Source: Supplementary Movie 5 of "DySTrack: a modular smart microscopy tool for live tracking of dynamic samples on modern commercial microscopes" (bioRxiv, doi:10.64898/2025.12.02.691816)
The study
The authors present software that analyses images during acquisition and updates the microscope stage position to follow a sample. One test sample is Hensen's node, the gastrulation organizer at the tip of the primitive streak, in living chick embryos.

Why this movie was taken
Embryos at stage HH3+ were electroporated with H2B-EGFP, grown in New culture for 8 h, then filmed at 38°C on a Nikon AX R confocal (20X dry objective). Green is H2B-EGFP, marking nuclei of electroporated cells only (mosaic); grey is transmitted light. Each frame is a maximum z-projection of three stitched tiles; the software tracked the node in the right-most tile. Posterior is to the right. These are the data of Movie 4 with the live tracking undone afterwards: each image is placed at its actual position on a larger canvas, and black areas were not imaged at that time. One frame per 10 min, printed clock 0 to 1310 min. Printed scale bar 200 µm (the legend says 100 µm).

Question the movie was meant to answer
How does the position of the node change in space over time, and what do the labelled cells and surrounding tissue do?

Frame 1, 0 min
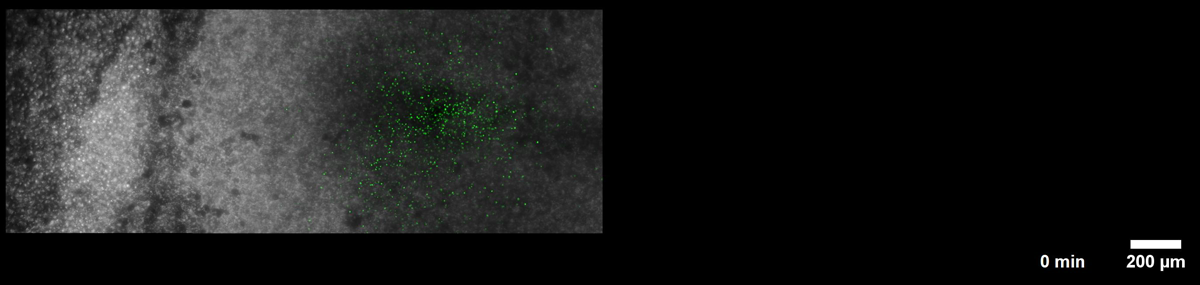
Hensen's node organizes the chick embryo's midline from the front end of the primitive streak. Epiblast cells pass through the node and streak to form deeper layers, and node cells contribute notochord, floor plate and some endoderm. In normal development the streak first elongates; the node then regresses posteriorly, leaving notochord behind it under the forming neural plate, while convergent extension, cell addition and growth lengthen the axis. The film asks how far and how steadily the node travels, and whether labelled cells move with it or stay behind in the new axis.

H2B-EGFP binds chromatin and passes to daughter cells, so it marks the electroporated cells and their descendants, a mosaic sample rather than a marker of node identity. Labelled nuclei are now densest in a compact midline patch over dark, thick tissue, probably the node and anterior streak, with sparser cells to either side and no long anterior trail. The streak presumably continues posteriorly as the faint dark band. Anterior to the patch lies smoother, mostly unlabelled tissue, then coarsely granular, probably yolk-rich cells near the area pellucida–area opaca border. The embryo therefore looks to be at or just before the onset of regression, around HH4–5, though one frame cannot show movement.

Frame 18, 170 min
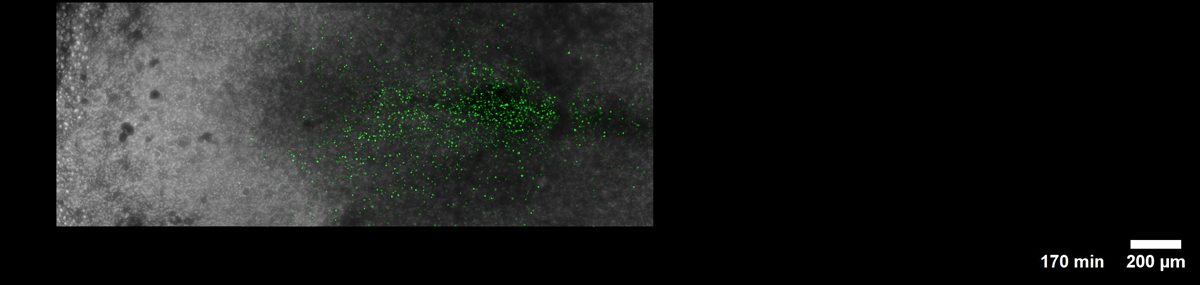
Regression has begun after a near-stationary first hour: the node region shifts only about 40 µm by 60 min, then speeds up to about 2 µm/min, for a net posterior shift of roughly 200–250 µm. The printed 200 µm bar is used here because it agrees with the microscope's stated sampling. Because the frames are placed at their true positions, this is real displacement.

The labelled population is also elongating. A dense group travels with the node region, a looser midline band now lies anterior to it, and further cells line the streak behind. After 80 min, labelled nuclei in the node advance at only about half the node's own speed, so the node is probably moving past some of its cells, which then join the band. H2B-EGFP cannot separate notochord from overlying neural plate. About 60% more nuclei become visible within 100 min, probably too fast for division alone, so rising expression or better focus likely contributes.

Meanwhile the granular border and dark clumps move anteriorly, the border farther than the clumps, and labelled cells 600–1000 µm anterior to the node drift the same way. The anterior area pellucida is therefore expanding as the node moves the other way, consistent with tissue-wide stretching, so regression is probably not driven by node migration alone.

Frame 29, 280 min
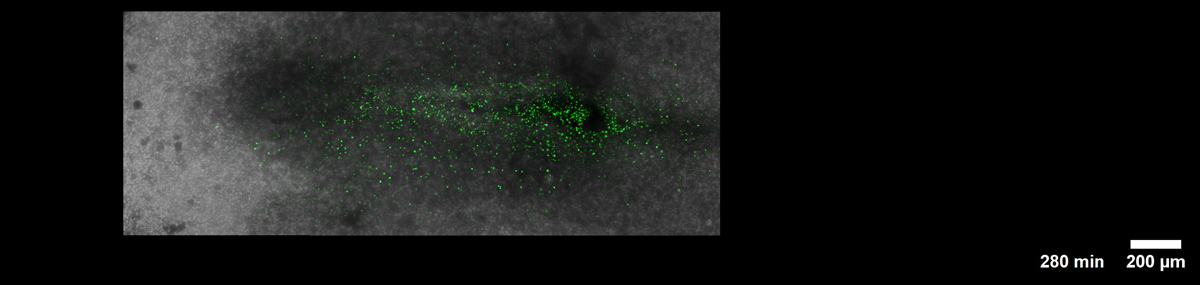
The node speeds up while the tissue anterior to it narrows and lengthens. Its dark, thick tissue moves about 270–300 µm posteriorly in 110 min, roughly 2.6 µm/min. A dark spot that sharpens at the posterior edge of the dense labelled group moves only about 130 µm, so it lags the node and is more likely a fold or clump in another layer than the primitive pit.

The labelled cells are fanning out. In the midline, nuclei in the node move posteriorly at about 1.7 µm/min, those about 500 µm anterior to it move little, and those beyond about 800 µm move anteriorly at 1.3–1.6 µm/min. The band therefore stretches along its length and not only at its node end. The cells also converge on the midline: the tissue lengthens by about 12–18% per hour and narrows by about 10% per hour, which is convergent extension in the labelled layers. The node outruns its labelled cells, so some also leave it anteriorly. A thinner labelled file still lines the streak posterior to it.

Dark clumps in the anterior area pellucida drift anteriorly by roughly 70–115 µm, so opposing stretch continues. A dark zone anterior to the band also deepens, perhaps thickening neural plate or an early head fold.

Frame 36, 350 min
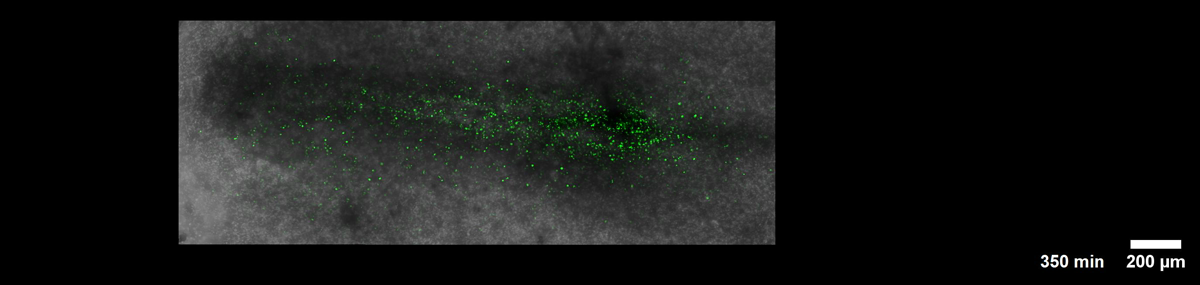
The axis keeps lengthening at both ends. The node moves about 190–220 µm posteriorly in 70 min, 2.7–3.1 µm/min, at least as fast as before. The midline band anterior to it stays continuous but thins as its cells spread apart, consistent with stretching of new axial tissue together with continued cell export from the node. Labelled nuclei in the node advance at only about 1.9 µm/min, so the node keeps overtaking its own cells.

The dark spot moves only about 80 µm, so labelled cells that had mostly been anterior to it now surround it and extend posteriorly. It therefore probably lies in another layer, one that regresses less than the node.

Anteriorly, the dark zone develops a sharper, rounded front. This front and nearby labelled cells move roughly 60–100 µm anteriorly, outpacing a neighbouring clump before it leaves view. In normal chick embryos the cranial end likewise moves opposite to the node, driven by midline convergent extension (PMC13192143). Embryonic tissue is probably advancing relative to an adjacent layer, favouring a thickening anterior neural plate or early head fold, though transmitted light cannot confirm folding.

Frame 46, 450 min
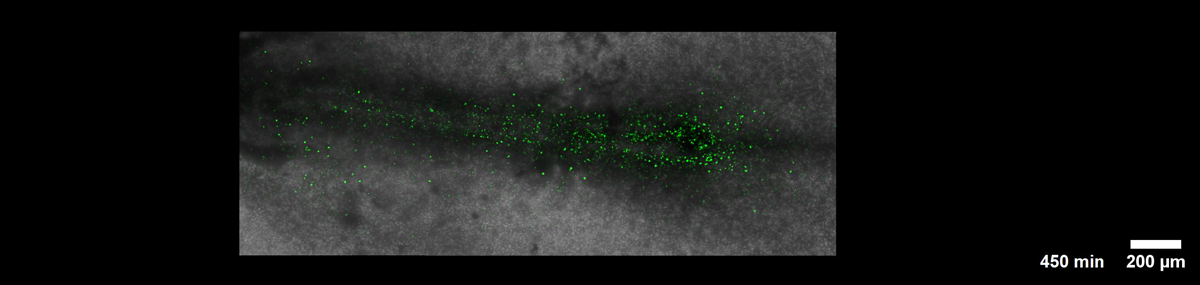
The embryo starts to segment as the node regresses and the head region takes shape. From about 410 min a faint notch appears beside the axis, and by 450 min about two clefts lie on each side, roughly 450 µm anterior to the node. They are almost certainly the first somite boundaries.

The node moves about 240–260 µm posteriorly in 100 min without an obvious pause. Labelled cells about 1000 µm anterior to it stay almost still, and those farther anterior drift 40–90 µm the other way. Most new length therefore arises between the node and that still zone, where the band thins as it lengthens.

The dark spot stays put as labelled cells travel past it, so it lies in another layer. The node's own dark tissue, ringed by nuclei, stays at the posterior end of the dense group. Just anterior to it, labelled cells lie mainly along two flanks of a sparser midline, possibly neural or paraxial tissue.

Anteriorly, the diffuse margin sharpens into a dark curved ridge, supporting a head fold or rising neural folds; its tip leaves view only because imaging follows the node.

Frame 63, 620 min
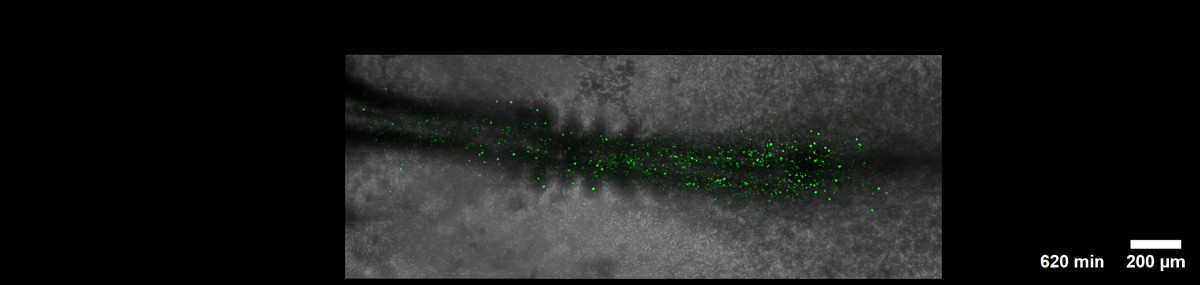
The embryo goes on segmenting its trunk while the node keeps regressing. The first clefts sharpen and are joined by new ones behind them: about three per side near 490 min and four by 620 min, marking the first somites. This pace fits the average of 75 min reported for the first five chick somites (PMC11025740). Formed clefts move little, while the dark node tissue moves about 420–470 µm posteriorly, at 2.5–2.8 µm/min. Axis therefore lengthens between the somites and the node, where unsegmented paraxial mesoderm would lie.

Fewer labelled cells crowd the node, and two long files now flank a sparse midline anterior to it. The node still outpaces its labelled nuclei, which move at about 2 µm/min, and several followed from its posterior side end up anterior to it. The population is thus being paid out and stretched into the axis; their tissue layer is unresolved.

Anteriorly, the dark margins become narrow bands on either side of a paler strip, supporting rising neural folds, though closure is not visible. Lateral labelled cells there move about 75 µm anteriorly, past a nearly stationary clump, more evidence that tissue layers slide over each other.

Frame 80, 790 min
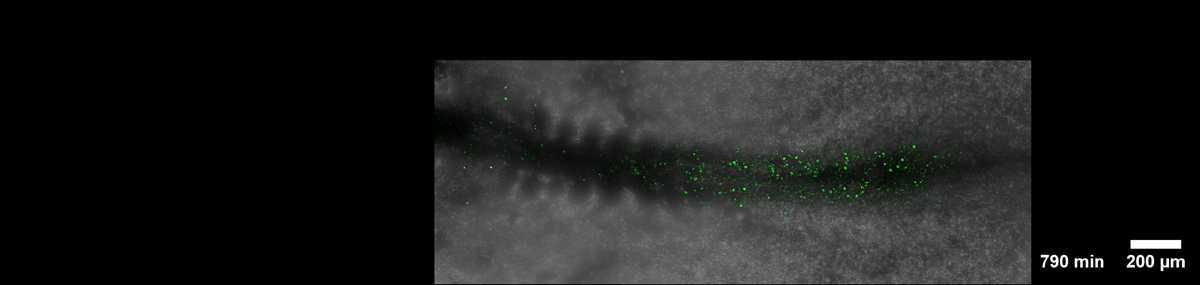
The node keeps regressing, but more slowly, while the embryo behind its path shapes somites and a neural tube. The dark node tissue moves about 350 µm posteriorly in 170 min, about 2.1 µm/min, against 420–470 µm over the last interval. Labelled nuclei in it move at about 1.8 µm/min and now nearly keep pace. The somite rows sharpen into roughly five or six blocks per side, and their posterior limit advances much less than the node. The unsegmented region between them therefore lengthens, as expected if new paraxial mesoderm is supplied faster than it segments.

Anterior to the somites, the paired dark bands draw together from about 680 min. The pale strip between them is reduced to a lens-shaped gap, probably neural folds meeting at hindbrain level, though fusion cannot be resolved.

Beside this region, some lateral labelled cells and a faint shadow now shift posteriorly while nuclei nearer the axis stay almost still. This reverses the earlier lateral drift, and may reflect deeper endoderm or heart-forming mesoderm moving as the foregut lengthens. In the last 20 min, labelled nuclei at somite level begin to fade as the tissue there loses sharpness, probably from defocus.

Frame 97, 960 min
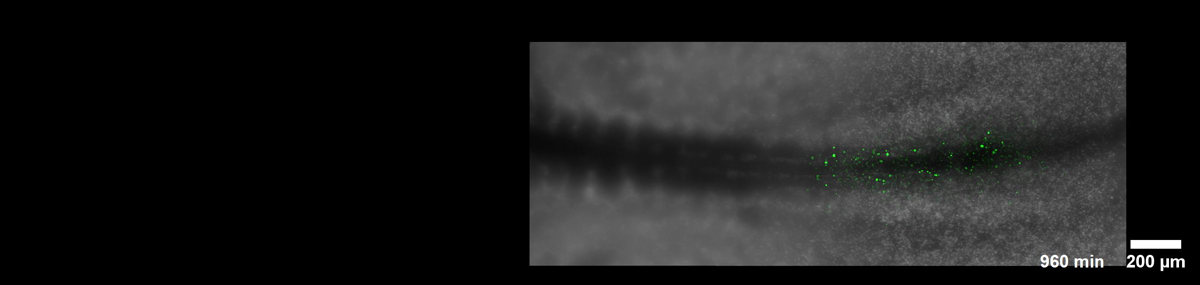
The node keeps regressing without pause, at about 2 µm/min until roughly 900 min and about 1.5 µm/min by 960 min. The dark node region and the labelled cells in it both travel about 320–380 µm in 170 min, so the node no longer clearly outruns its remaining labelled cells. Its path also bends sideways in line with the curving streak, which suggests that the axis as a whole is bowing.

The earlier somites barely move, and probably one or two more blocks appear behind them. From about 850 min, thin pale lines become clear along the axis between somites and node, probably boundaries between the neural tissue and flanking unsegmented mesoderm, with the trunk axis taking shape progressively from the front.

The labelled band seems to shorten sharply from its anterior end, but its cells vanish in place. At somite level nearly all labelled nuclei disappear by about 820 min, while nuclei closer to the node stay numerous and the axis at somite level loses its fine texture. These cells have therefore almost certainly left the focal range; the authors note that the embryo begins to curve out of plane. The remaining population narrows, consistent with continued convergence.

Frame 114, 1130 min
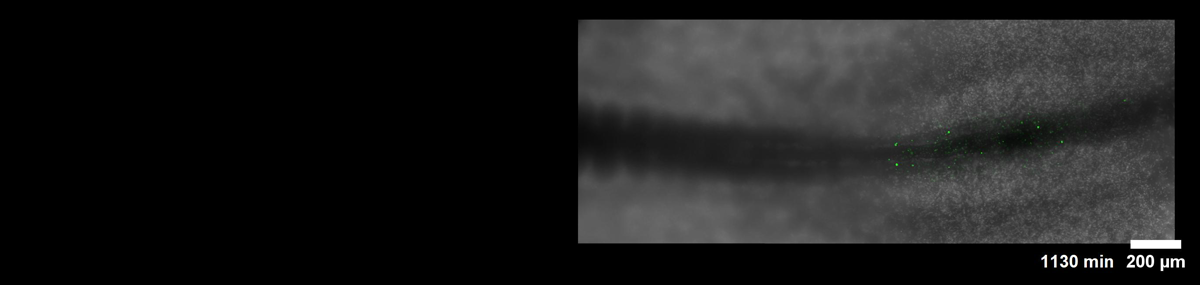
The node keeps regressing but is losing speed: its dark, thick tissue and the labelled cells in it move about 180–210 µm posteriorly in 170 min, against 320–380 µm in the last interval, and slow to below 1 µm/min by the end. They advance steadily, without a pause, and still drift sideways along the curved streak, so the axis continues to bow. The labelled cells left in the node region now move with it.

A labelled nucleus at the anterior end of the group moves only about 80 µm. The tissue between it and the node is therefore still stretching, while the somite clefts further forward stay almost fixed. Elongation thus remains concentrated toward the tail end.

Far fewer nuclei are visible, even within the node region. Export into the axis may contribute, but the anterior cells again disappear where the tissue loses texture, and the remaining signal dims, so defocus, bleaching or plasmid dilution by division are also likely. The somites blur too, so I cannot say whether new ones formed.

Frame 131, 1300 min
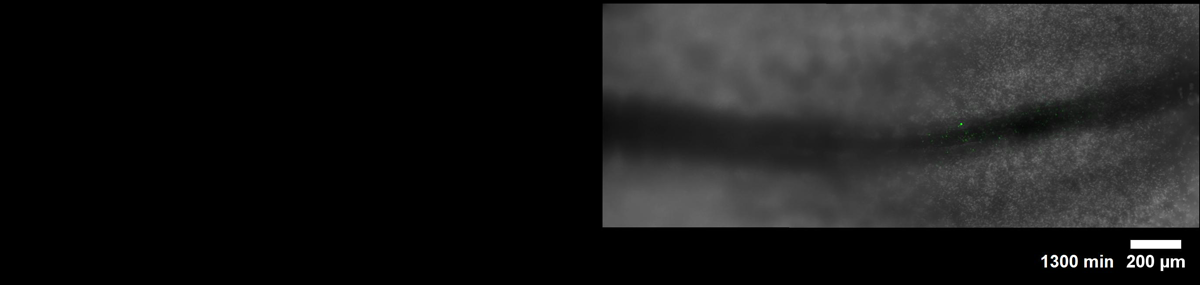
Regression has nearly run down: the node region and the labelled nuclei in it move only about 40–90 µm posteriorly in 170 min, against about 180–210 µm before, plus a sideways drift of similar size. A labelled nucleus just anterior to the node, followable throughout, moves about 55 µm the same way, slightly faster early on. Because its distance to the dark node tissue hardly changes, little stretching remains locally, unlike in the previous interval.

The somite clefts that stay visible drift about 20 µm anteriorly and also sideways, so the axis still lengthens slightly and bends as a whole. One further cleft may appear behind them, but blur prevents a count.

In normal chick embryos the regressing node joins the shrinking streak to make the tail bud, which goes on supplying the trunk (PMC13192143). That transition may contribute here, but it would not by itself explain near rest. Declining health or altered membrane tension in culture could also slow the node, and bending out of the imaging plane would hide some movement. Labelled nuclei dim and vanish further, one bright anterior nucleus after about 1240 min, probably through defocus, bleaching or dilution; cell loss is not shown.

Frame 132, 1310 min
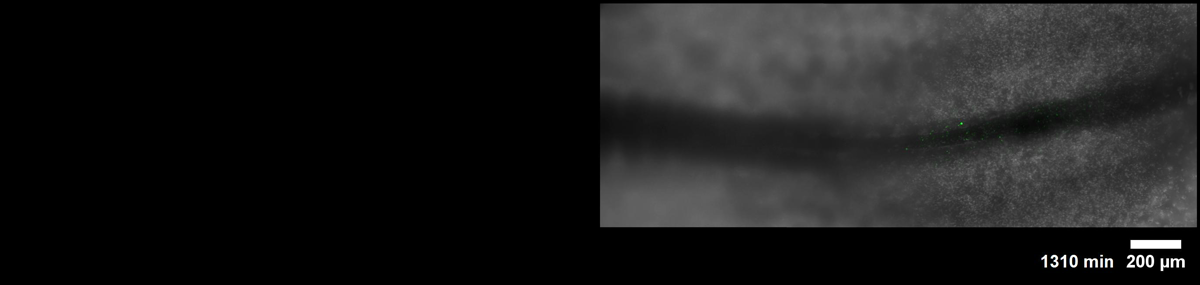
The node does not visibly regress over these last 10 minutes. The bright labelled nucleus just anterior to it, the fainter nuclei in the dark node tissue and the texture of the flanking tissue all stay within a few µm of their previous positions. At the slow rate of the last interval, only about 3–5 µm of movement would be expected, so this frame cannot tell a full stop from continued creep. The imaged field itself steps slightly anteriorly, which is a stage correction and not tissue moving back.

A few faint nuclei anterior to the bright one are easier to see while the posterior flank blurs. This small change in focus supports defocus as one reason labelled cells disappeared earlier.

Across the film, the node starts almost still, regresses for many hours while somites and neural tube form anterior to it, then slows nearly to rest. Whether that end reflects the normal shift toward tail bud formation or limits of culture remains open.

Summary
Hensen's node lies at the front of the primitive streak. As it regresses, cells it leaves behind, together with convergent extension, build the midline. Here the node region shifted only about 40 µm in the first hour, then travelled posteriorly for the rest of the film, about 2.4 mm in all. Speed was about 2.4–3 µm/min from 170 to 620 min and about 2 until 900, averaged 1.1 from 960 to 1130, and ended at or below about 0.5.

H2B-EGFP cells began as a compact patch and fanned out into a long, narrowing band. Nuclei in the node moved posteriorly, those about 500–1000 µm anterior stayed nearly still, and those farther anterior moved the opposite way. An early head fold or thickened neural plate appeared from about 280–350 min. The first somite clefts appeared from about 410 min and were paired by 450. Neural folds approached each other from about 680 min. From about 620 min, most lengthening lay between the somites and the node. Late on, the axis bowed, stretching near the node faded, and the labelled nuclei dimmed or left focus.

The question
The movie answers the position part clearly. Node-region tissue started nearly still, regressed without an obvious pause, then slowed nearly to rest while following the curving streak (0, 350, 620, 1130 and 1310 min). The printed 200 µm bar is consistent with the stated sampling and with the 100 µm bar on the companion film of the same field. The resulting somite spacing, about 110 µm, is close to the 118–155 µm reported for early chick somites (PMC11025740).

It answers the cell part in good part. Until about 620 min the node moved faster than its labelled cells, several of which passed from its posterior to its anterior side. Labelled tissue lengthened by about 12% and narrowed by about 10% per hour at its peak, so cell export and convergent extension both contributed (280, 350 and 620 min). However, H2B-EGFP does not mark node identity, projection merges the tissue layers, and defocus hides most axial cells after about 820 min (960 and 1130 min).

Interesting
1. The node overtook its labelled cells by roughly 0.6–1 µm/min until about 620 min, but later the visible ones kept pace with it. Other chick work finds that most cells leave the node while resident cells stay in its posterior part (PMC8812687), so the late cells may be residents. The overtaking is fairly clear, residency uncertain. Single-cell labelling of the posterior node, followed to tail bud stages, would test it.

2. Anterior labelled cells moved past nearly stationary clumps (280–620 min), and some lateral cells later reversed. Tissue layers probably slide over each other, perhaps as head fold and foregut form. I am moderately sure. Labelling epiblast and endoderm separately, with z-resolved tracking, would test it. The two labelled flanks beside a sparse midline from about 450 min may likewise be neural or paraxial cells beside unlabelled notochord; SOX2, TBXT and TBX6 staining could tell.

3. Regression slowed from about 900 min and was nearly at rest after 1130 while the axis bowed. At reported rates of 75 then 90 min per somite (PMC11025740), this embryo would have only about ten of its roughly 52 somites by then, so near rest looks early for normal development. Culture limits, mechanical resistance or declining progenitor supply are possible, and bending out of plane hides some movement. The slowing is clear, the cause is not. Replicates staged by somite number, altered membrane tension, and proliferation and cell-death assays would help.

